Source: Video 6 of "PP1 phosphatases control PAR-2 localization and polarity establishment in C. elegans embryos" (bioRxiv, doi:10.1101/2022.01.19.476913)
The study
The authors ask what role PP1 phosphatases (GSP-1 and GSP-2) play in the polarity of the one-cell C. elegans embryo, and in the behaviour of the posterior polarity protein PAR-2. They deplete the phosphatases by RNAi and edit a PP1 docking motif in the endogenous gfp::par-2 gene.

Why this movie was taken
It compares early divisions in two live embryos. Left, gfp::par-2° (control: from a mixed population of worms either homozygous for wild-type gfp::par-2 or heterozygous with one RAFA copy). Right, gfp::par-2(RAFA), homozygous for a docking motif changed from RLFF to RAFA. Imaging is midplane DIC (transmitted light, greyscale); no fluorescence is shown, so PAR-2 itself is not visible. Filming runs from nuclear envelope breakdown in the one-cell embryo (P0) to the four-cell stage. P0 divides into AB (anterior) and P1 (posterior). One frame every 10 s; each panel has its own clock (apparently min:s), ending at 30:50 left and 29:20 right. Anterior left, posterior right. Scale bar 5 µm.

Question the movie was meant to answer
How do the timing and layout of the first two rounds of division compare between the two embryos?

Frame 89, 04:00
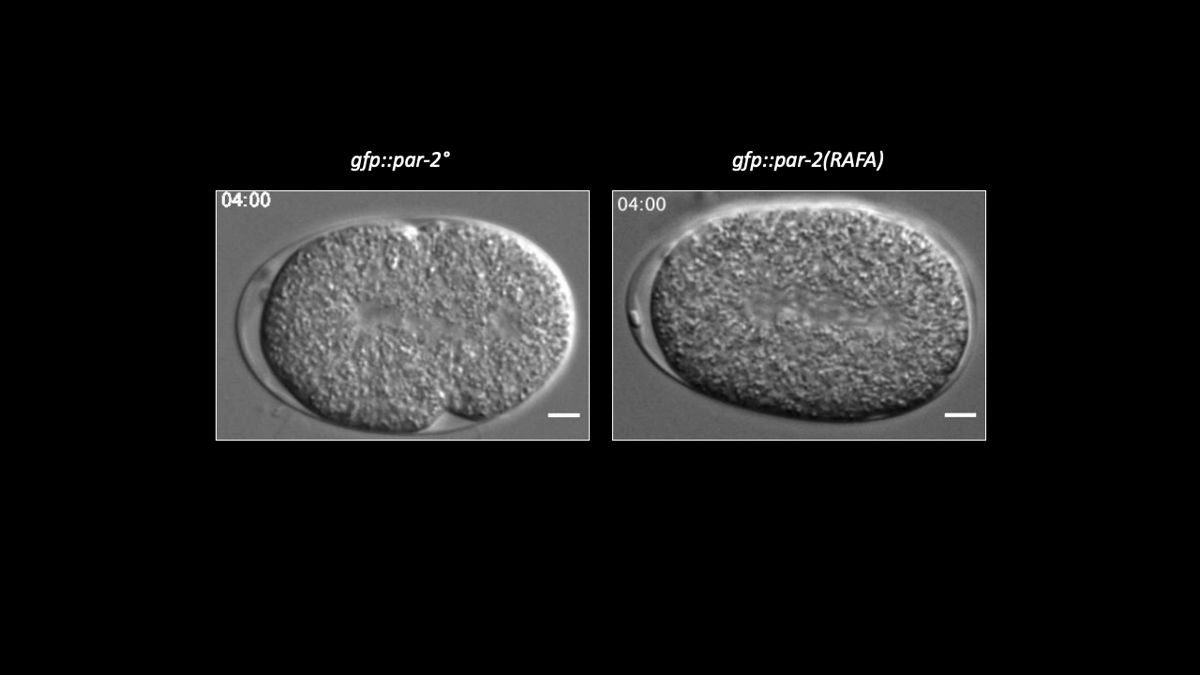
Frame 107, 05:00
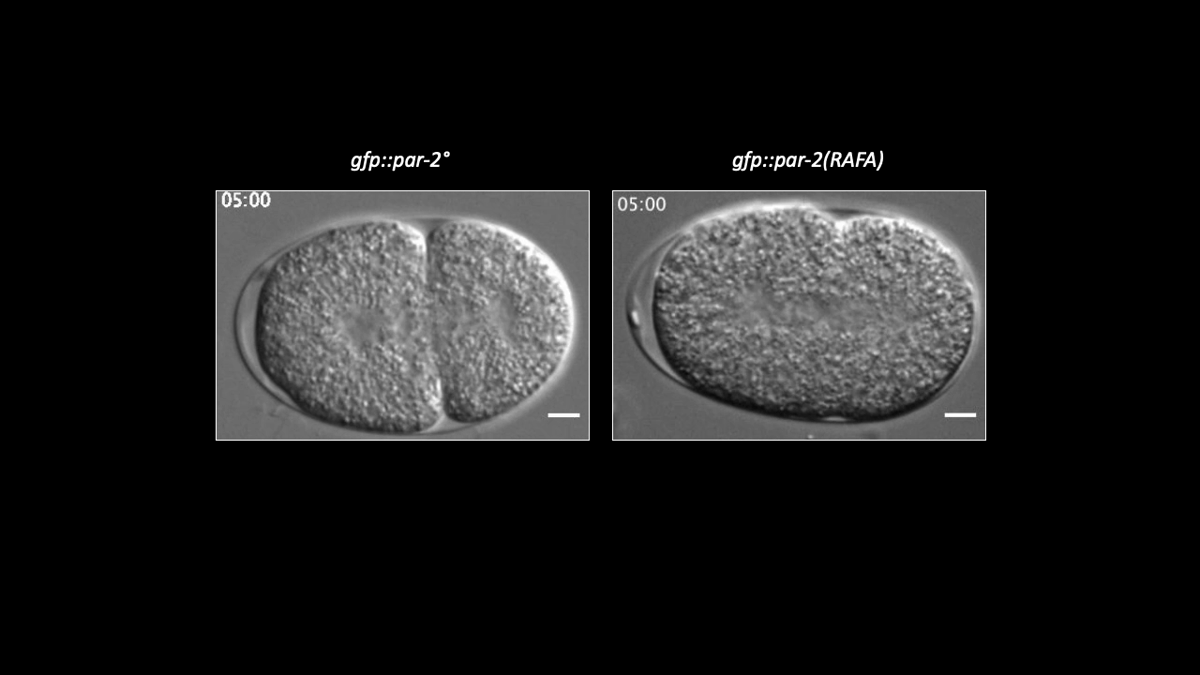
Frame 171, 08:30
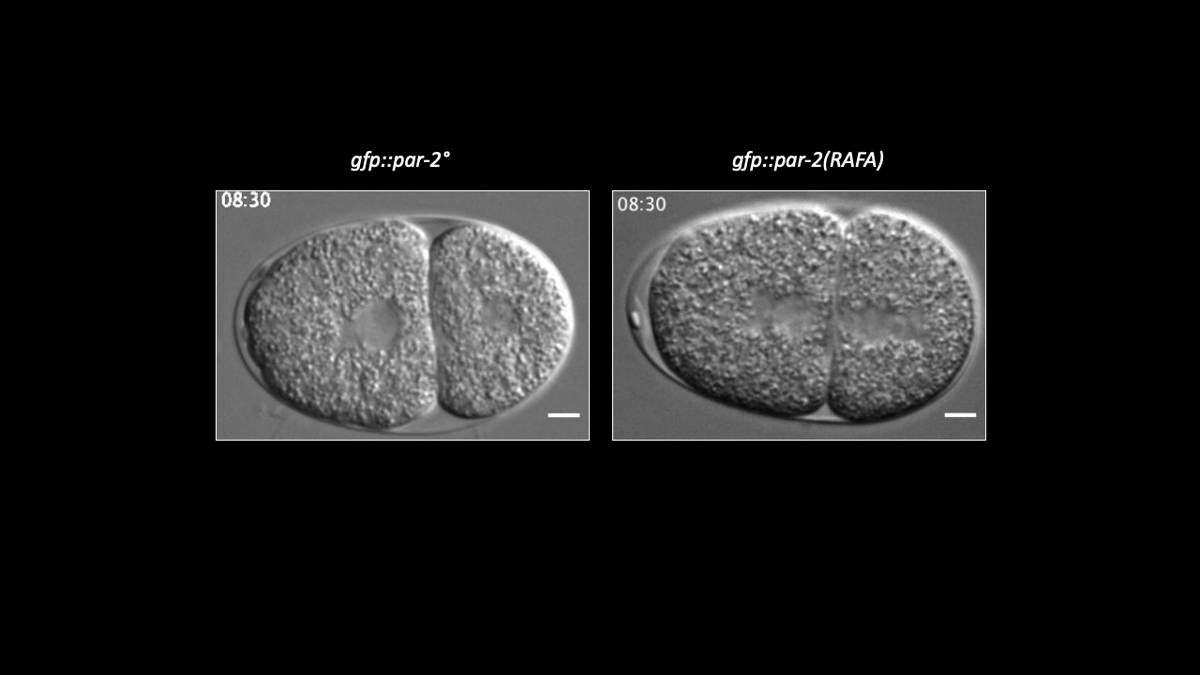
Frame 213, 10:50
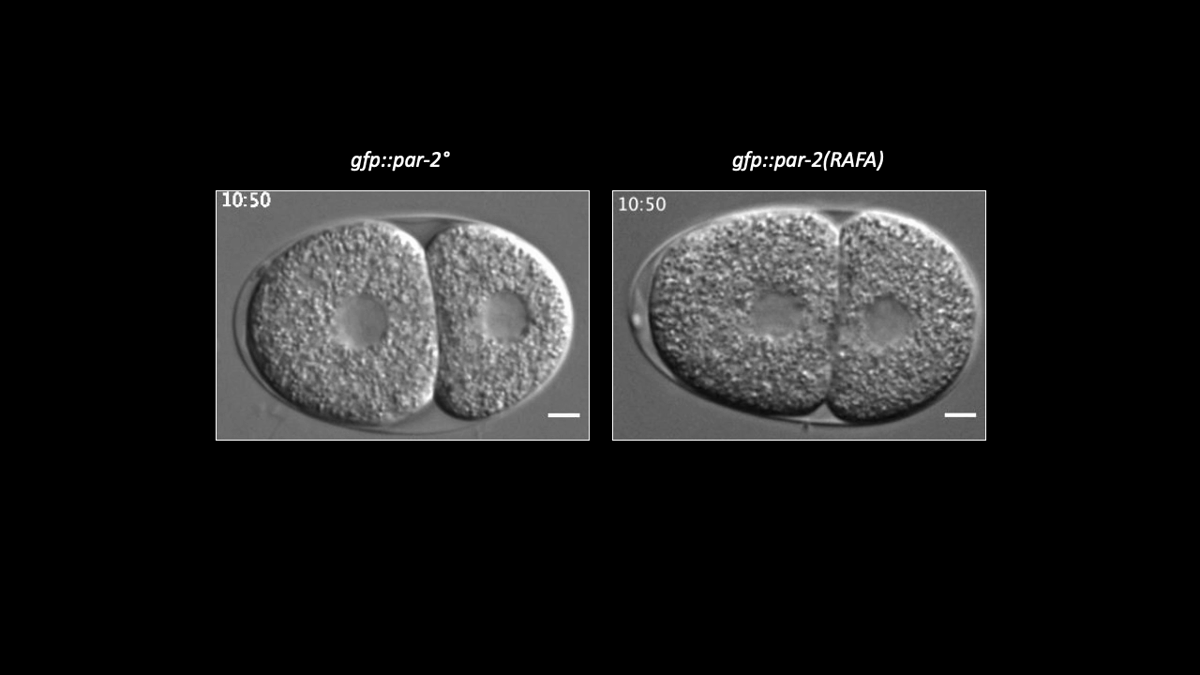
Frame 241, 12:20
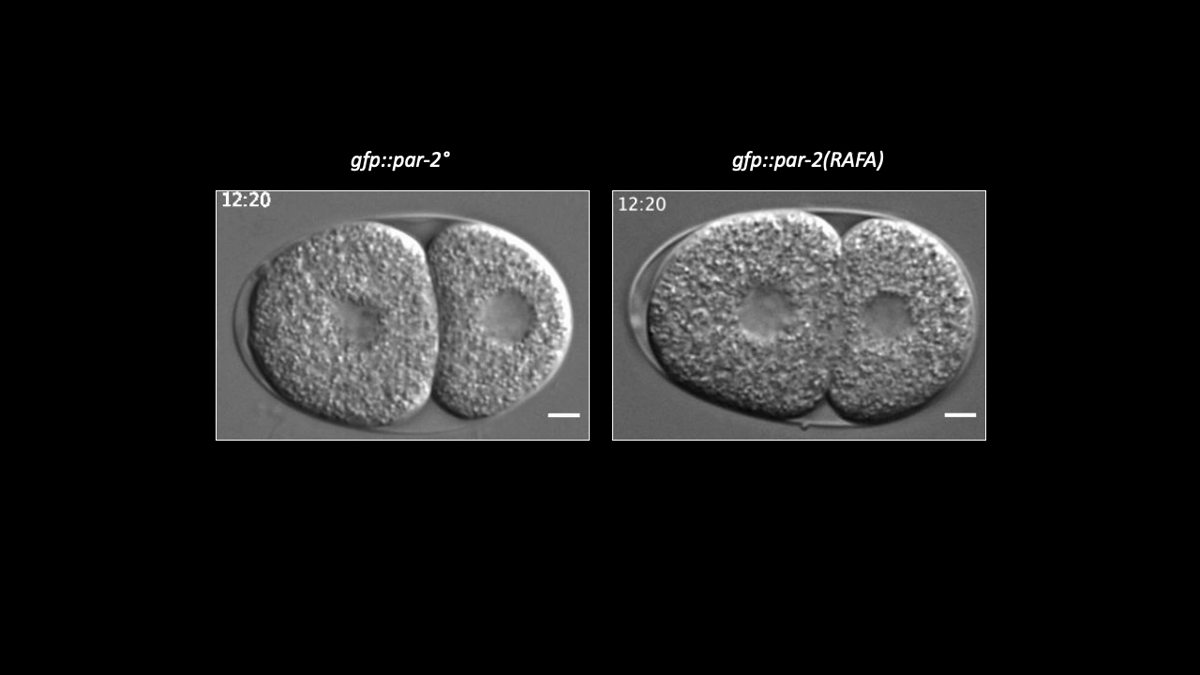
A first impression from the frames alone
P0 divides at least as unequally in RAFA as in the control, although later P1 polarity outputs fail. The frames show the RAFA furrow starting posterior of mid-length and the settled AB–P1 boundary lying, by eye, at least as far back as the control's. The same embryo later has a transverse P1 spindle and near-synchronous sisters. Strong loss of PAR-2 function is known to tend toward more equal first daughters. Inference: size asymmetry needs less PAR-2 activity, or is supported by a parallel cue (early cortical flow, PAR-1, LGL-1), whereas P1 orientation and timing need PAR-2 maintained or re-established in P1. One embryo cannot settle this.

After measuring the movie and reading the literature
One mutant embryo divides unequally, against its group's average
The PAR-2 mutant worm embryo in this movie does split into a large front cell and a small back cell, much as the control does, but the paper's own plot shows that only a small minority of mutant embryos look like this and that on average they divide more equally.

In a normal one-cell worm embryo, PAR-2 at the posterior helps to push the first spindle back, so the anterior daughter AB is larger than P1. P1 later turns its spindle onto the long axis and divides after AB. The RAFA mutation removes the PP1 docking motif of PAR-2 and leaves PAR-2 mostly in the cytoplasm. The first reader noticed that the RAFA embryo in Video 6 still divides unequally.

The decisive test goes against the general inference. Digitised Fig. S3D gives RAFA 52.1±2.3% and control 55.1±1.1% of embryo length; only 3 of 23 RAFA points lie above the control mean. The text says the furrow is variable and shifted anteriorly. Tests that would address mechanism (paired size, spindle angle and lag; lgl-1; PAR-6 imaging; 3D volume) cannot be run on these files.

The observation itself holds for this one embryo. The boundary lies at 57-59% of cell length in RAFA and 56-59% in the control; furrow notches at frame 119 give 57.8±0.9% and 56.7±0.9%. AB takes 0.57-0.59 of the midplane area against 0.59. Area at frame 213 and estimated volume in all three frames are slightly lower in RAFA, so 'about as unequal' is the fair wording. Both nuclei are in view together, which makes an oblique section unlikely. Later the P1 furrow cuts in from the posterior pole (supplied frames), and P1 breaks down its nuclear envelope about 1 min after AB, against about 3.3 min in the control. AB still leads.

The other examples are mixed. Video 5's RAFA embryo is control-like (55.3-55.8%) but ends before P1 divides; the Fig. 4C RAFA still is more equal (51.8%). Video 2's pkc-3 embryo is more unequal than its wild type, the reverse of the means in Fig. S1A, and the two gsp-1/-2(RNAi) embryos of Video 4 measure 60-62% with poor edges. Single examples are thus poor guides; Video 6's were chosen by cell-cycle time. My values for this embryo reach slightly beyond the highest plotted RAFA point, so its exact place in the plot is unknown.

The best explanation is ordinary variability of a strong par-2 mutant. Its cause is untested: the authors note weak residual PAR-2, but my profile of Video 5 could not establish it. The nearest paper, PMC11627365, finds size and timing lost together below about half PAR-2 dosage. What is left is one embryo in which size and P1 outputs part company. A by-product: the n values in the Fig. S3D legend look swapped.

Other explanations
(1) Size asymmetry in general needs less PAR-2 activity than P1 orientation and timing (first reader). For: this one embryo; Video 5's RAFA embryo is also unequal. Against: RAFA mean size asymmetry is clearly reduced (Fig. S3D, ; 20 of 23 dots below the control mean), and graded PAR-2 depletion elsewhere loses size and timing asymmetry together below about 50% dosage (PMC11627365). About 0.07 as a rule; as a description of a subset, not excluded. (2) A parallel cue (flow, PAR-1, LGL-1) supports size asymmetry in some embryos: compatible with the main explanation and not testable in DIC. (3) Oblique section: about 0.05; both nuclei in view and proportions roughly steady over frames 119-241, but no z-stack. (4) An unusually equal control: disfavoured, since it measures 56.7% by notches against 53.0-57.2% plotted. (5) Genotype mis-assignment: about 0.02, since the P1 division looks mutant.

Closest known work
Nearest: PMC11627365 (PLoS Biol 2024; passages opened): graded PAR-2 RNAi with size and timing asymmetry scored by dosage in individual embryos. Same: variance peaks near threshold; PAR-6 domains persist without visible PAR-2. Differs: size and timing are lost together below about half dosage; dosage, not a docking-motif mutant. PMC4319824 (PLoS One 2015; passages opened): par-2 mutants with central spindle, equal daughters and lost asynchrony; the passages read do not describe control-like outliers. PMC7972452 (eLife 2021; passages opened): the opposite dissociation, size equalised through lin-5 with PAR-2 and MEX-5 polarity intact. PMC12714725 (EMBO Rep 2025; passages opened): the passages returned do not report RAFA. PMC3631973 (PAR-2, LGL-1, CHIN-1) could not be opened, a lead only. Left as new: one RAFA embryo in which control-like size coexists with failed P1 outputs; that is a single case.

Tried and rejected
Automatic texture segmentation: masks took in eggshell and halo; replaced by hand outlines. Cortex/cytoplasm profile in Video 5: it shows the control's posterior PAR-2 (1.12-1.24 at frames 120-180), but RAFA gives 0.90-0.93 posterior vs 0.86-0.88 anterior, too small a difference to claim a residual domain, so the residual-PAR-2 mechanism has no support from my own measurement. Video 2 as calibration: wild type 52.9-54.6%, pkc-3 56.3%, the reverse of the group means in Fig. S1A; single examples here do not represent group size asymmetry. Video 4 gsp-1/-2 RNAi: 60.2 and 61.6% vs control 57.1%, which runs against a simple 'PP1-PAR-2 loss makes division equal' reading; edges are blurred and the class I furrow is mostly one-sided, so I give it little weight. The same landmark measure does register a more equal RAFA embryo (Fig. 4C, 51.8%).

